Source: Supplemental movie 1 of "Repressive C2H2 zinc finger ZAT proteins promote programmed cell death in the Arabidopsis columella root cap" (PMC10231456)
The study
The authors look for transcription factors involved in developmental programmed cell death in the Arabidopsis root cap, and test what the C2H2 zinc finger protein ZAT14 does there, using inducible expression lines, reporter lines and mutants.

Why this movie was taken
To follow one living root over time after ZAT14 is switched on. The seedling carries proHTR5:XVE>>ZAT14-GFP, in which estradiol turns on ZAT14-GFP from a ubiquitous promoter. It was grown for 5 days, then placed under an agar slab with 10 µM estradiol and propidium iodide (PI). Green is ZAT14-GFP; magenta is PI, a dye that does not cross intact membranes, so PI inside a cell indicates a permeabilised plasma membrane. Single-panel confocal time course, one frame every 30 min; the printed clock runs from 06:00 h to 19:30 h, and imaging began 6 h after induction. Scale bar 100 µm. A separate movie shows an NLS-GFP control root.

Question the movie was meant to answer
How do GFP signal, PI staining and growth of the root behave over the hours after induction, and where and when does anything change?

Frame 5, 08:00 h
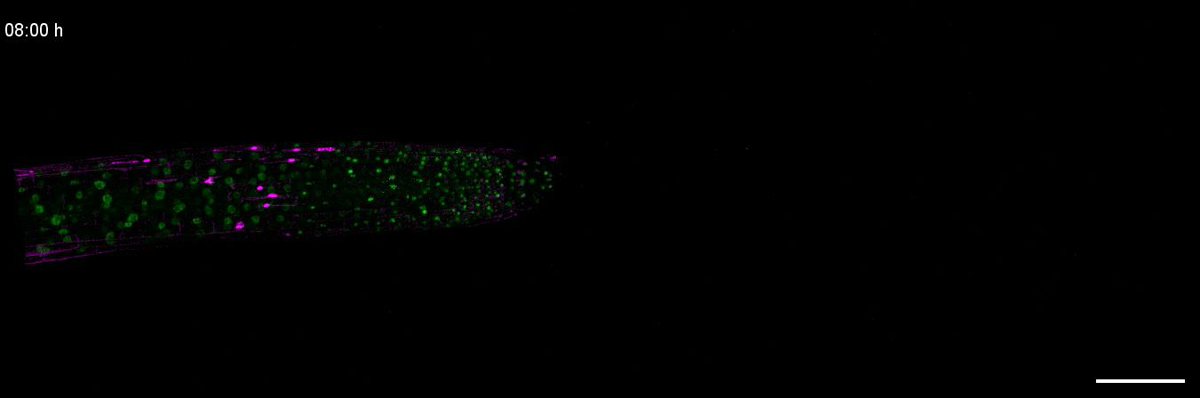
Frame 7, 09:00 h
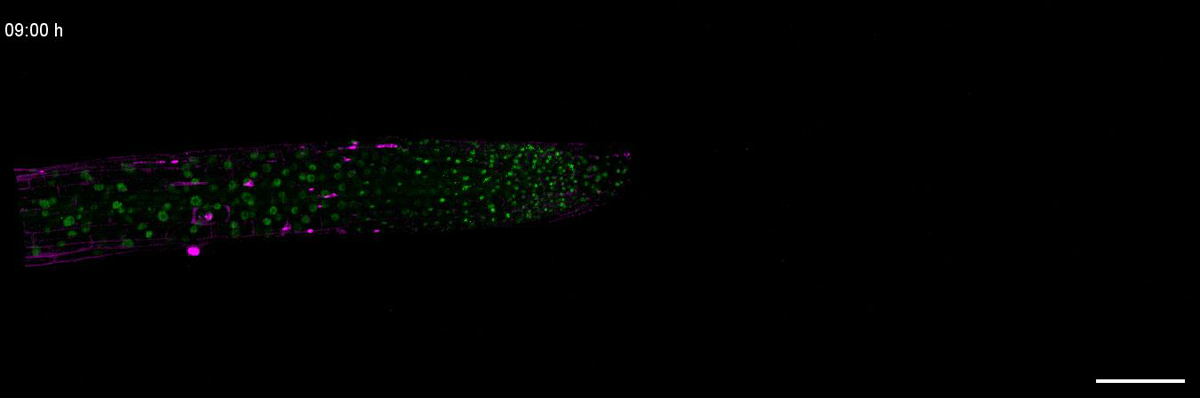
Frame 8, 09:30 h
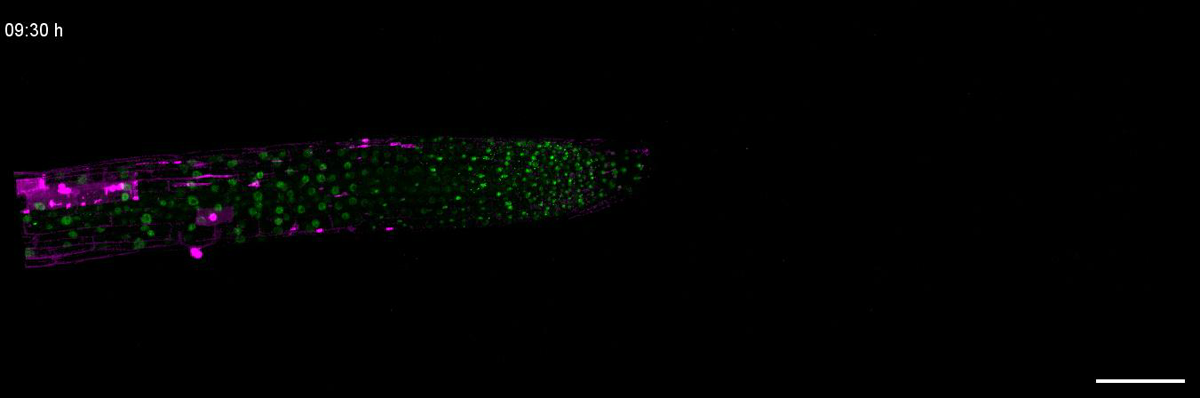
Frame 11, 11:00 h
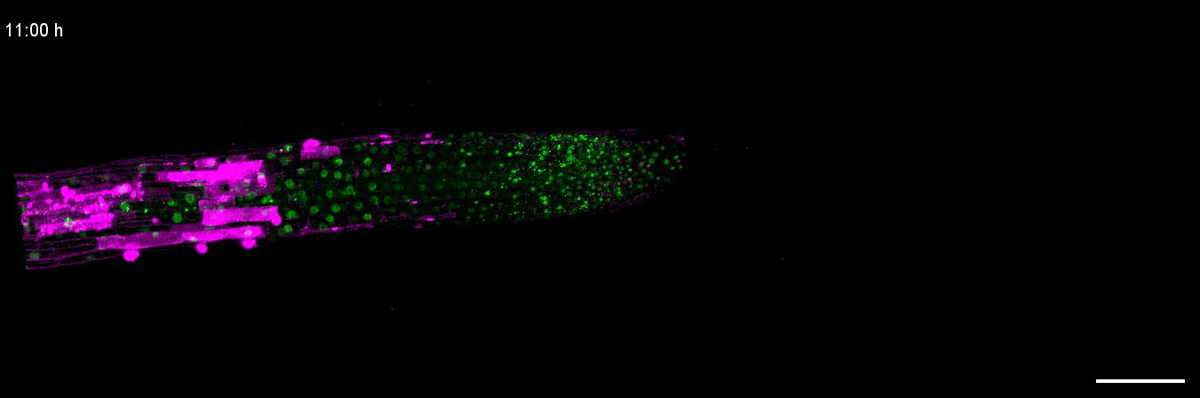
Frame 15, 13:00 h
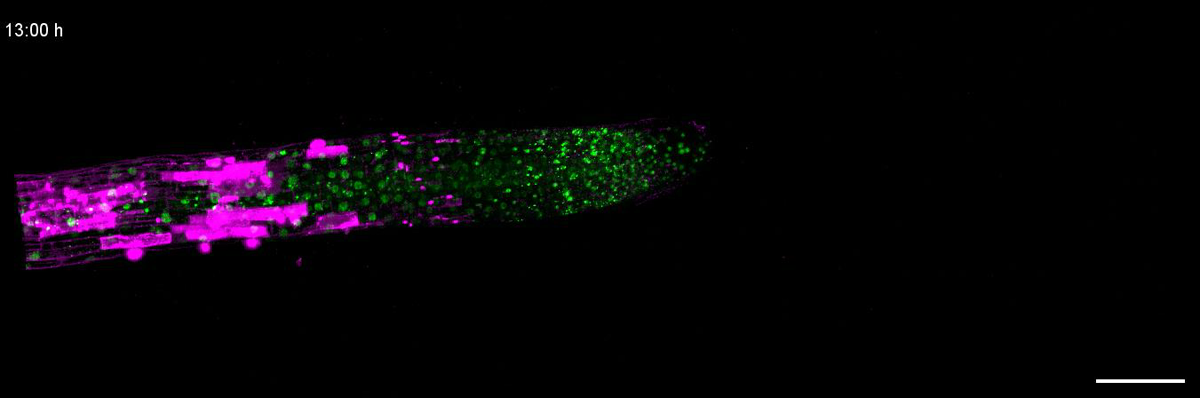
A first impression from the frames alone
PI-positive surface bodies appear before the cell beside them floods. Frames: a round PI-positive body stands on the lower flank at 09:00 h. At 09:30 h the cell beside it shows only a stained outline, and at 10:00 h that stretch is fully flooded. Another body on the same flank is present at 10:30 h, when the cell beside it is only weakly stained; that cell is clearly filled at 11:00 h. If dye simply entered dying cells through a leaky membrane, cell filling should come first or together with the body. Inference: the first event may be local wall or membrane failure at the surface that expels cytoplasm, with general permeabilisation later. Death could then be partly mechanical (turgor against a weakened wall) rather than purely an internal execution programme.

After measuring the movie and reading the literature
Blobs outside dying root cells before dye floods
In one root forced to make the protein ZAT14, two of four dye-stained blobs on the root surface appeared half an hour to an hour and a half before dye filled the cell beside them, which may mean those cells leaked at one spot first; whether leaking kills them is untested.

What cannot be tested comes first: no membrane or cytosol marker, no depth, no osmotic treatment and no second ZAT14 movie are available, so neither extrusion nor its role in death is shown.

What is seen is narrow but real. After ZAT14 is switched on, PI-bright bodies appear outside the root contour: none in frames 1-6, one at 09:00, a second at 10:00, two more at 10:30. They are 12-17 µm across, lie against cells that also flood, and persist. The control root has none.

The body clearly comes before the cell fills in two of four cases. Body A is saturated at 09:00 and 09:30 while the cell beside it is as dark as unstained tissue (8 and 10 of 255), then 198 at 10:00. No stained nucleus is seen in it, and its stained walls converge on the body. Body D leads its cell by one frame, although staining just under the body is not excluded. Cell C is already weakly stained when its body appears. Body B and its cell appear together, and A and B flood as one connected region, so calling them two cells is a reading of the walls.

My best reading is local extrusion from surface cells through a weak point in the outer wall. Root-hair bulges fit poorly because positions along the cell vary. Root-cap corpses fit poorly because nothing lies there one frame earlier. Projection of another layer is not excluded, and body A drifts relative to tracked nuclei.

The first reader's further step, mechanical death, is not established, and its logic fails. Leaky cells need not fill at once: the paper's 5-min kymograph shows nuclear GFP fading, then a PI-stained nucleus, then slow filling. Exposed contents would also stain faster than a walled cell. Proximal tissue floods at 09:30 with no external body. A late wall failure in a cell already dying would look the same, and I rate it slightly likelier than primary rupture.

The paper does not discuss the bodies in the passages read. Its 24-h images show similar blobs at the root edge in several ZAT14 lines, without timing, and it lists wall genes among those lowered by both ZAT14 and SMB, an indirect link. The nearest paper opened describes internal decompartmentalisation in root-cap death; another discusses wall loosening and root-hair bursting at low pH. What is left as new is small: external bodies that precede cell filling in two of four cases in one root. Minute-scale imaging with membrane and cytosol markers, with and without osmoticum, would decide.

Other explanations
1. Extrusion as a consequence of an internal death programme: about 40%. For: Fig. 5A order with no obvious body; cell C; body-free flooding. Against: no stained nucleus in A for two frames. Not separable from primary rupture at 30 min.
2. Projection: stained nuclei, or part of a dead cell at another depth: about 12%. For: flattened layers; drift of A relative to tracked nuclei. Against: size, position beyond the contour, no dead neighbour before A.
3. Root-hair bulges stained first: about 8%. For: small bumps on surface cells. Against: position along the cell varies (A and C near the middle, B toward the tip end, D at the shootward end); no unstained bulge earlier.
4. Root-cap corpses stuck on the surface: about 7%. For: PI-positive corpses lie on this root from frame 1 and loose flakes appear later. Against: no candidate one frame earlier; none attached in the control.
5. Display saturation or compression: about 3%. Hides detail but cannot create the bodies.

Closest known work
Nearest opened: PMC7615778 (passages). Root-cap death under SMB is an ordered internal decompartmentalisation, with PI entry and vacuole collapse about 10 min after nuclear envelope breakdown and a plasma membrane that stays impermeable to proteins. Same: root death programme in this network followed with PI. Differs: no expulsion of contents in the passages read. Left as new: external PI-positive bodies, and their lead over cell filling in 2 of 4 cases, in ZAT14-induced ectopic death.
PMC7582640 (passages): low pH kills transition and elongation zone cells; cites bursting of root hairs and reduced wall stiffness of epidermal cells before death. Same: zone, and wall loosening before death. Differs: trigger; bursting is of root hairs.
PMC10315306 (passages): wall protrusions in sku5 sks1 roots; a developmental wall defect.
PMC4112626 (abstract only): bubble-like extrusions on rice srh2 root hairs, attributed to weak walls.
PMC9270968 (abstract only): wall sensing under salt; related by wall integrity only.
PMC10231456 is the source paper.

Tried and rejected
Cross-correlating green nuclei to register the lower flank gave weak or nearly static shifts, while body A and the walls drift; cell boxes were re-measured relative to each body, with the same order. Nuclear GFP loss was not used, since projection and colour compression mix layers. Cell E was meant as a body-free comparison (spot 232 with cell median 7 at frame 7; 56, 150, 209 at frames 8-10), but its spot could be a body seen face-on, so it is only weak evidence. Tip positions at frames 1-3 (355, 397, 256) are unreliable and unused. Ten title-and-abstract searches returned no report of extrusion before PI entry after inducing a death factor.

